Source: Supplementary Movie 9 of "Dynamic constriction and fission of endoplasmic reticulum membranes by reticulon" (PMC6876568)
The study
The authors ask how the ER-membrane protein reticulon (Drosophila Rtnl1) and the membrane-fusion protein atlastin affect the ER network, using fly tissue, cultured cells and purified protein in lipid nanotubes.

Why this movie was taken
COS-7 cells have a spread-out tubular ER that can be followed live. This cell overexpresses Drosophila Rtnl1; the live imaging of this kind was done about 12 h after transfection, at 37 °C, by epifluorescence. The ER is most likely labelled with the luminal marker mCHERRY-KDEL, though the movie caption does not name the marker. Single small greyscale field; contrast appears inverted, so labelled ER should look dark on a light background (inferred from the frames, not stated). Taken at 10 frames/s; the printed clock runs from 0.0 to 29.4 s, and many frames in the file are repeats. Scale bar 5 µm. No control cell is shown.

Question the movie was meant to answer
How do individual ER branches behave over about half a minute in a cell overexpressing Rtnl1, and where and when does anything change?

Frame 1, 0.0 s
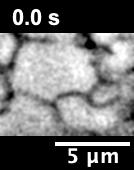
The ER in this COS-7 cell is a network of membrane tubules enclosing one lumen, joined at three-way junctions around cytoplasm-filled polygons. In animal cells generally, motors and growing microtubules pull out new tubules, atlastin fuses them into junctions, and reticulons support high curvature through hairpins wedged into the cytosolic leaflet. Tubules also slide, shorten and are lost, so the network reflects a balance. Here Rtnl1 is in excess, and the movie asks whether individual branches stay continuous, thin, break or re-fuse.

At the start the network is still largely connected: tubules surround most of a polygon about 5 µm across, and below it a well-filled, arched branch runs between junctions. Filling is uneven, however. The branch running from the left side of the polygon to the lower junction is faint and patchy, the upper branch fades out partway along, and denser spots sit at junctions and along the left side. If the marker is luminal mCHERRY-KDEL, weak stretches probably hold less lumen per unit length, as expected of constricted tubules, although leaving the focal plane would look similar. The tubules are near or below the resolution limit, so intensity is a better guide to calibre than apparent width. One frame without a control cannot attribute this unevenness to Rtnl1.

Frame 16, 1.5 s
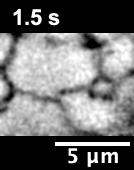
The ER is remodelling within a second or so: junctions slide, branches straighten and the luminal marker redistributes along them. The arched branch flattens into a nearly straight, fainter and more beaded tubule, while the small loop at its right end draws into a compact ring about 1.5 µm across. Membrane tension and junction sliding could explain both, with motors pulling on neighbouring branches.

Marker along the ring's lower side gathers into dense spots with a paler stretch between, looks more even at 1.0 s, then becomes spotty again. This suggests reversible narrowing or lumen movement rather than a lasting break. The arch's left end remains only weakly joined to the lower junction, as it was at the start, so no scission can be called there.

The upper branch fades to an isolated patch, through constriction, breakage or loss of focus. In contrast, the formerly patchy lower-left branch now looks more continuous, so its earlier faintness was not a permanent interruption.

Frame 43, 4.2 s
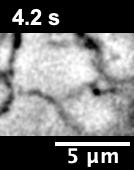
Two of the three branches at the lower junction lose luminal signal together, refill, and one pales again, so the lumen is probably emptying and refilling rather than being cut. The tubule joining the ring to the junction was well filled at 1.8-2.4 s, so the weak join noted earlier had filled in. It pales from 2.7 s to about half its former signal at 3.6 s, and the downward branch fades with it. Both recover at 3.9 s, when the ring's branch can be followed along its length, but that branch is pale again at 4.2 s. The left branch dims far less, which argues against a whole-field focus change but not local tilting.

As the ring's branch fades, marker gathers into one dense spot at the ring's lower-left corner and the ring narrows. Constriction probably displaces lumen toward that junction, and excess Rtnl1 could favour it. A severed tubule retracting into the spot is less likely, given the recovery at 3.9 s.

The left and downward branches change from an angled bend to a smooth arc by 4.2 s, as expected if the third pulls less. The arc's left end also pales near the polygon's side, a possible break.

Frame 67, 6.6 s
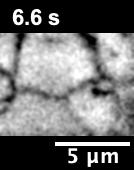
The branch that had lost its signal refills, so the lumen here appears to empty and recover within seconds. The tubule from the ring to the lower junction is well filled by 4.8 s, pales at 5.1-5.4 s and is traceable along its length again at 5.7 s. At 6.0-6.2 s a gap opens beside the junction, against the dense end of the neighbouring tubule, but closes by 6.3 s. A narrow membrane neck that lets lumen back in is probably simpler than repeated breakage and atlastin-driven refusion, though these frames cannot exclude it. The possible break at the polygon's side also refilled by 4.5 s.

Signal loss now shifts to the third branch at that junction, running downward. It fades at 5.4 s, partly returns at 5.7 s and is barely traceable by 6.6 s, while the other two form a shallow sagging line. The ring opens, then flattens as marker spreads along its lower side. Constriction, altered pulling or local defocus could contribute.

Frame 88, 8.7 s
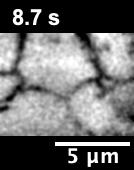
Luminal contents shift between beads and pale stretches here, and a concentrated spot disperses within about half a second. Along the ring's lower side, marker gathers into one bead by 7.3 s; it is still dense at 8.0 s but gone by 8.4 s, when a curved tubule occupies that corner. By 8.7 s the ring has collapsed toward a compact junction with a short downward branch. The bead probably emptied into connected tubules, perhaps as a narrow neck opened, although movement out of focus is possible.

The polygon's right side also holds a discrete bead from 7.0 s, then becomes more evenly filled by 8.7 s, again favouring reversible constriction over a lasting cut.

At the lower junction, the two upper branches lose their clear join around 8.0 s but meet faintly at an angle by 8.7 s. The third branch becomes weakly traceable again, so its earlier fading was probably not permanent loss; renewed pulling could explain the sharper bend.

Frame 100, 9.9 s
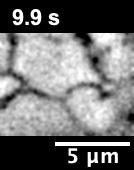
The ER lumen is becoming beaded along both sides of the polygon within about a second. On the right side, a fairly even tubule gathers marker into a patch by 9.5 s, then a compact, round bead by 9.9 s with paler tubule on either side. The left side also pales over most of its length from 9.7 s, leaving a dense spot near its upper end. Constrictions squeezing lumen into short varicosities would explain both; excess Rtnl1, which promotes curvature, could favour this, but no control shows it. Thin tubule remains traceable, so neither side is shown to be cut.

The left junction slides outward and the short tubule below it lengthens and tilts, suggesting a sideways pull.

At the former ring, a small loop is still visible at 9.7 s, but by 9.9 s a pale gap separates the polygon's right side from the arched branch, a new possible break. The branch leading rightward has also faded. At the lower junction, the downward branch now continues smoothly from the left branch, while the arch's join stays faint.

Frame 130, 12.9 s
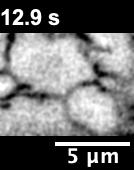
The polygon's right side now becomes the strongest candidate for a broken ER tubule. The gap separating it from the arched branch closes by 10.4 s, so that was not a lasting break. The round bead then elongates by 10.9 s as the tubule above it pales, and marker becomes concentrated near the joined junction, forming two beads by 11.9 s. By 12.9 s a dense, blunt, bent stub faces a pale gap below the upper segment. Constriction may have driven lumen downward before the neck severed; excess Rtnl1 could favour this, but a thin unfilled tether or local defocus remains possible. The stub has not clearly retracted.

Near the left junction, a short blunt branch separates from the tubule leading to the lower junction from 10.9 s, suggesting junction rearrangement or a new side branch. By 12.9 s its link to the polygon's left side is very pale, another possible break. The lower junction's three branches remain faintly traceable, again consistent with reversible emptying.

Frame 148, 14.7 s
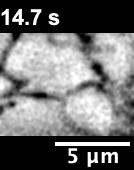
The two branches flagged as possible breaks regain luminal signal, so neither was a lasting cut. On the polygon's right side, the upper segment extends faintly back to the bead by 13.5 s. The bead rounds up at 13.8-14.1 s with pale tubule on both sides, then lies on a traceable tubule at 14.4 s. By 14.7 s it has lengthened toward the arched branch, while a pale neck persists above it. A constriction that passes lumen intermittently fits better than scission, though rapid breakage and refusion or focus shifts remain possible.

On the left, the pale link fills by 14.1 s, and the blunt branch becomes a short spur on the reconnected junction. The polygon's left side then slants outward, suggesting a pull on its lower end.

Between the left and lower junctions, marker condenses into a bead by 13.5 s and spreads into a spindle by 14.7 s. The lower junction's downward branch fades again and its join to the arch is very pale, probably another emptying. The small loop beside the arch, visible at 14.1 s, is no longer resolved.

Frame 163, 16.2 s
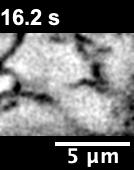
The arch loses its link to the lower junction, the strongest sign of a broken ER tubule so far. The join is still traceable at 14.7 s, weakens by about half at 15.0-15.3 s and from 15.6 s fades to near the level of the surrounding cytoplasm, leaving a tapered free end about 1 µm from the left branch. At that moment the left branch still curves continuously into the downward branch, so only the arch has parted. Constriction ending in scission, or release of the arch at the junction itself, would look like this. Earlier gaps here refilled, so an emptied tether remains possible. By 16.2 s the left branch ends bluntly and the downward branch has faded too, perhaps another emptying.

The ER also absorbs the side spur at the left junction. Luminal marker fills the spur densely at 15.0 s; the spur swings upright at 15.3 s and is gone by 15.6 s, leaving a smooth tubule around the small neighbouring polygon and a dense bead at its base. Membrane tension probably drew the spur into its parent tubule.

On the polygon's right side, the pale neck becomes traceable at 15.6-15.9 s and pales again by 16.2 s, further supporting intermittent constriction.

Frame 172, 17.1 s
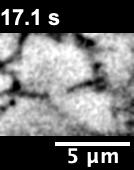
The lower junction has not simply been cut: the downward branch refills by 16.5-16.6 s, when a faint, continuous tubule curves from the left branch into it. That weakens the break suggested at 16.2 s for this pair. The branch pales again by 17.1 s, as expected of a thin tubule that empties and refills. The arch is different. Its left end stays unjoined at 16.5 s, reaches faintly toward the left branch at 16.8-17.0 s, then straightens by 17.1 s with a gap of just over 1 µm. It is now the better scission candidate, though an unfilled tether could still hold it in line.

On the polygon's right side, the dense stub thins into a bead on a fine stalk by 16.5 s; by 17.1 s the bead is smaller, with pale necks above and below, while marker reappears around the small loop at the arch's right end. Lumen probably drained that way.

The polygon's left side bends abruptly by 17.1 s, suggesting a sideways pull, while the bead at the left junction persists.

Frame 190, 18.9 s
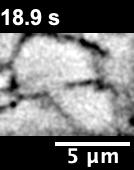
The ER lumen on the polygon's right side empties into the neighbouring junction. The bead and the marker around the small loop merge into a dense, knobbly cluster by 17.4-17.7 s. At 18.0 s a thin tubule is traceable from the upper segment to this cluster, so the necks had not severed it. The cluster then shrinks while the arch stays well filled, leaving the right side pale but faintly visible at 18.9 s. This fits drainage through an opening neck. The upper branch, patchy since early on, becomes nearly continuous by 18.9 s, through refilling or return to focus.

At the lower junction, the left and downward branches join at 17.7 s, separate around an isolated bead at 18.0 s, then rejoin by 18.3 s and straighten into a sharp angle, another reversible emptying. The arch's free end stays about 1.3 µm away, strengthening the case for scission there, though an unfilled tether remains possible.

The polygon's left side relaxes from its bend into a straight tubule by 18.0 s, as if a sideways pull was released.

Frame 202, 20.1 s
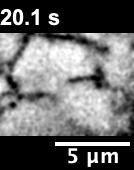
The lower part of the polygon's right side refills, then shortens from its base, which argues against a severed tubule recoiling. Marker refills it by 19.2 s, leaving a pale stretch below the upper branch. The filled stub then shortens from about 1.2 to 0.8 µm by 20.1 s, but its upper tip holds its position while the junction with the arch slides roughly 0.3 µm toward it. Junction sliding under tension explains this better than retraction. Marker meanwhile concentrates at that junction. A faint trace toward the upper branch at 19.5-19.8 s and the repeated refilling here favour a thin, surviving tether.

The dense stretch of the upper branch spreads into a more continuous tubule, whose tip turns outward, away from the stub.

The arch's free end flexes downward at 19.8 s and straightens by 20.1 s, still about 1.5 µm from the left branch. That mobility fits a free end or a slack tether. The downward branch is faint at 19.5 s, then barely traceable, another emptying.

At the left junction, the bead stretches into a spindle joining the polygon's left side to the lower-left tubule, so that link has refilled.

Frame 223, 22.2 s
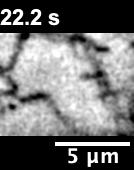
The arch's broken branch now retracts, the best evidence for scission so far. Its free end holds until about 20.4 s, then draws back roughly 1.1 µm toward the right-hand junction by 21.6 s, close to 1 µm/s. It stalls there with about 1 µm of stub left, and the gap to the left branch reaches roughly 2.5 µm. Membrane tension probably reels the severed tubule into the network; tubules with free ends have been proposed to be unstable for this reason (PMC5021524). Draining lumen contributes or mimics it, since the tip pales before shortening at 21.0 s, but no tether refills across the gap.

Meanwhile, the downward branch at the lower junction refills by 20.4 s and stays continuous with the left branch through 22.2 s, turning the former three-way junction into a simple bend.

The polygon's right side is less likely to be cut: a faint tubule links stub and upper branch at 21.3-21.5 s and again at 22.2 s, favouring a surviving narrow tether. The upper branch, by contrast, breaks up into dense segments separated by paler stretches. At the left junction, a pale gap reopens beside the lower-left tubule by 22.2 s, perhaps another reversible constriction.

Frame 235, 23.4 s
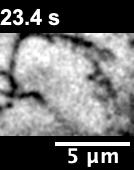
The severed branch of the arch shortens again in one step, which strengthens the scission reading. Its stub drops from about 1.1 to 0.8 µm between 22.5 and 22.8 s, then barely changes, and by 23.4 s it ends as a small bead beside the polygon's right side. No tether or new contact is visible across a gap now around 3 µm wide. Tension probably absorbs the stub into its parent tubule against some drag or anchorage, though draining lumen could contribute.

The polygon's right side, in contrast, was not lastingly cut: at 22.5-23.2 s a thin, beaded tubule links it to the upper branch. The upper branch also refills, so that by 23.4 s its separate dense segments form a nearly continuous tubule reaching the polygon's upper left corner.

At the left junction, the polygon's left side straightens as its lower end swings inward and meets the small polygon's wall. The pale gap beside the lower-left tubule fills by 22.8 s, narrows again at 23.1 s and is bridged at 23.4 s, consistent with reversible constriction. The downward branch remains traceable to 23.1 s, then pales beyond a short, filled bend, probably another emptying or a local focus shift.

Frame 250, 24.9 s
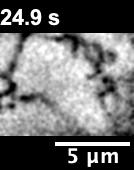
The tubule formed by the left and downward branches is losing its luminal link to the left junction, making this the next possible break. The join narrows at 23.7 s and pales by 24.0 s. A gap of roughly 0.5 µm then persists to 24.9 s beside a dense, blunt end, while marker also pools in the small polygon's wall opposite. Constriction probably pushes lumen to both sides. The blunt end has not clearly retracted, and earlier gaps here refilled, so an emptied tether remains likely. The downward branch refills by 23.7 s and is still faintly traceable.

The upper branch's outer, free-ended segment gains a new contact. A pale gap sets it apart at 24.0 s; it then swings against the polygon's right side and by 24.6-24.9 s forms the outer wall of a small loop. This could be fusion with its neighbour, although tubules crossing or lying side by side would look similar. The upper branch's left part pales, and a dense spur bends into the polygon.

The polygon's right side stays fairly continuous to 24.6 s, then breaks into dense beads with a pale neck by 24.9 s, as expected of rapid, probably reversible constriction. The arch's stub persists as a short side spur, so its shortening has paused without any refusion.

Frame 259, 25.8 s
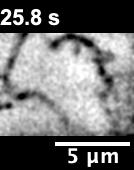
The ER finishes absorbing the severed branch of the arch. Its remaining spur shortens to about 0.5 µm at 25.2 s and is gone from 25.5 s, leaving only the beaded parent tubule. Disappearance without refusion completes the retraction sequence and supports scission, although emptying of a thin remnant cannot be excluded.

A second branch may now be breaking. The stretch joining the upper branch to the polygon's upper left corner, still faint at 24.9 s, loses its signal by 25.2-25.5 s. The branch's left end then curves inward and stops at a dense bead roughly 2 µm from the polygon's left side by 25.8 s. Scission or emptying would explain this, but the lost stretch ran along the edge of the view and could have slipped outside it.

Nearby, the small loop between the upper branch and the polygon's right side closes within about half a second: its pale centre fills in, and by 25.8 s a single tubule remains. The two walls probably merged as their junctions slid together. The inward spur pales as the upper branch fills, suggesting that its lumen drained there. The pale neck on the right side refills by 25.2 s, consistent with reversible constriction. At the left junction, the previous gap narrows and is faintly bridged by 25.8 s, weakening the case for scission there.

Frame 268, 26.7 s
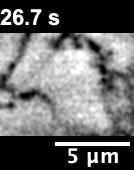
The ER's left junction stays connected while it is pulled outward, so the gap flagged there at 24.9 s was not a lasting cut. A faint patch bridges the polygon's left side and the lower-left tubule at 26.1 s. By 26.4 s it is a thin link, and by 26.7 s the left side meets it at a sharp angle, with only a narrow pale neck before the tubule. The tubule's round bead meanwhile spreads into a longer dense stretch, probably as local constriction relaxes. The downward branch swings about 0.5-0.8 µm toward the left junction between 26.1 and 26.7 s, suggesting a pull or release farther along.

In the upper branch, a pale gap opens beside the inward spur as the spur darkens at 26.1 s, closes as it pales at 26.4 s, then reopens by 26.7 s. This fits lumen shuttling across a constriction, though focus shifts could contribute. The branch's left end flexes but regains no clear link to the polygon's left side or upper left corner. On the right, a faint rightward tubule reappears from 26.4 s.

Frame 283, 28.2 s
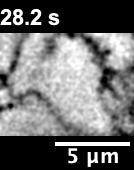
The lower-left tubule empties its dense stretch and becomes one thin, fairly even branch, as expected when a constriction relaxes and lumen spreads. The dense stretch persists through 27.4 s but is gone by 27.7 s, as the tubule becomes traceable to the left junction and farther along the downward branch. A faint link to that junction remains at 28.2 s, again supporting a reversible constriction over a cut. The downward branch also swings back outward by 27.0 s, reversing its previous movement, so the pull was transient.

The upper branch's free end lengthens inward from 27.0 to 28.0 s, then pales and separates from a dense spot by 28.2 s. This could be constriction, breakage or defocus; faint haze toward the lower tubule might be a thin tether, but no connection is resolved.

On the polygon's right side, beads gather into a dense cluster from 27.7 s while a short branch below it becomes visible. Luminal pooling at a junction probably explains this, with the branch either refilling or newly extending.

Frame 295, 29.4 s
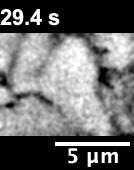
The ER network ends as it behaved throughout, with its lumen filling and emptying within fractions of a second while most branches survive. At the left junction, the link to the lower-left tubule fills by 28.5 s, with a dense bead where they meet, and is thin and pale again by 29.4 s. The polygon's left side shortens to a dense rod by 28.8 s, refills by 29.1 s, then becomes evenly faint; its continuous trace argues against a cut. The downward branch empties beyond a dense stretch, leaving a faint continuation.

From the upper branch's free end, a faint line runs inward and reaches the pointed peak of the lower tubule at 28.5-28.8 s. By 29.4 s the line is stronger near its middle but stops roughly 0.8 µm short, and the peak has relaxed into a smooth curve. A thin tubule that touched and tugged the lower tubule before letting go would fit, as would a tether whose last part emptied; defocus is possible.

On the right, the beads merge into one mass while a pale tubule below becomes traceable. The arch's lost branch remains the best scission candidate; without a control, Rtnl1's contribution is unresolved.

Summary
The ER in this COS-7 cell is a connected tubular network whose shape reflects pulling, membrane tension, fusion and loss. Over 29.4 s most branches survived while luminal signal redistributed within fractions of a second. The branch from the arch to the lower junction paled to about half at 3.6 s, together with the downward branch, and was refilled by 4.8 s. On the polygon's right side, a round bead formed by 9.9 s, then gaps opened and refilled repeatedly. Constrictions that intermittently pass lumen explain this most simply, with local focus shifts as a possible contributor.

Some changes were structural. A side spur was absorbed into its parent tubule at 15.3-15.6 s. The arch parted from the lower junction at 15.0-15.6 s and reached faintly toward its neighbour at 16.8 s without rejoining. It stayed about 2 µm long until 20.4 s, retracted to about 1 µm by 21.6 s and 0.8 µm by 22.8 s, and was gone from 25.5 s. The lower junction's other two branches remained as a simple bend. Tension probably drove the retraction. Elsewhere, a free-ended segment of the upper branch came against the polygon's right side and enclosed a small loop by 24.6-24.9 s, which closed by 25.8 s.

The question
The movie answers this partly. Individual branches bead, pale and usually refill within seconds, especially on the polygon's right side (9.9-14.7 s, 17.1-18.9 s) and at the left junction (23.7-26.7 s). One branch changes lastingly: the arch loses its link to the lower junction around 15.6 s, then retracts without visible refusion until it is gone. The frames at 15.6, 17.1, 21.6, 22.8 and 25.5 s show this best. A second candidate is the upper branch, which loses its link to the upper left corner by 25.2-25.5 s and does not regain it, but that stretch lay at the edge of the view. Scission followed by retraction is the likeliest reading for the arch. However, a luminal marker would miss an emptied membrane tether: tubules rich in another reticulon, Rtn4a, can be too narrow to hold a luminal marker (PMC5021524). The arch also parted at or near a junction, and tubule retraction is frequent in ordinary ER whereas mid-tubule fission is rare (PMC5021524). Without a control cell, the movie cannot attribute constriction or scission to Rtnl1. New images arrive only every 0.3 s on the printed clock; if they were really taken 0.1 s apart, as the stated 10 frames/s could mean, all speeds here would be three times higher.

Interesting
First, lumen shuttles between beads and pale necks, often near junctions. The redistribution is fairly certain, the mechanism is not. Pinching has been proposed to pump ER lumen, but fluid-mechanical modelling found tubule pinching too weak to account for measured transport (PMC11643642), so the necks may gate flow more than drive it. Imaging membrane and luminal markers together, with photoactivated luminal protein and control cells, would test it.

Second, the arch's stub did not retract steadily. It stayed put for nearly 5 s after parting, drew back at close to 1 µm/s for about 1.2 s, then stalled and stepped. A residual tether giving way, or cytoskeletal anchors releasing one by one, could explain the delay and steps. I am fairly confident in the time course, less in its cause. Laser-cutting tubules with and without Rtnl1 or microtubules would compare recoil.

Third, the arch's free end made no lasting contact in about 10 s, while the upper branch's free segment met a neighbour within about a second. Fusion may depend on close contact with enough atlastin rather than on time. This is tentative: it rests on two events, and the second could be overlap. Counting refusions across many cells, with atlastin labelled, depleted or co-expressed, would show whether fusion limits repair.

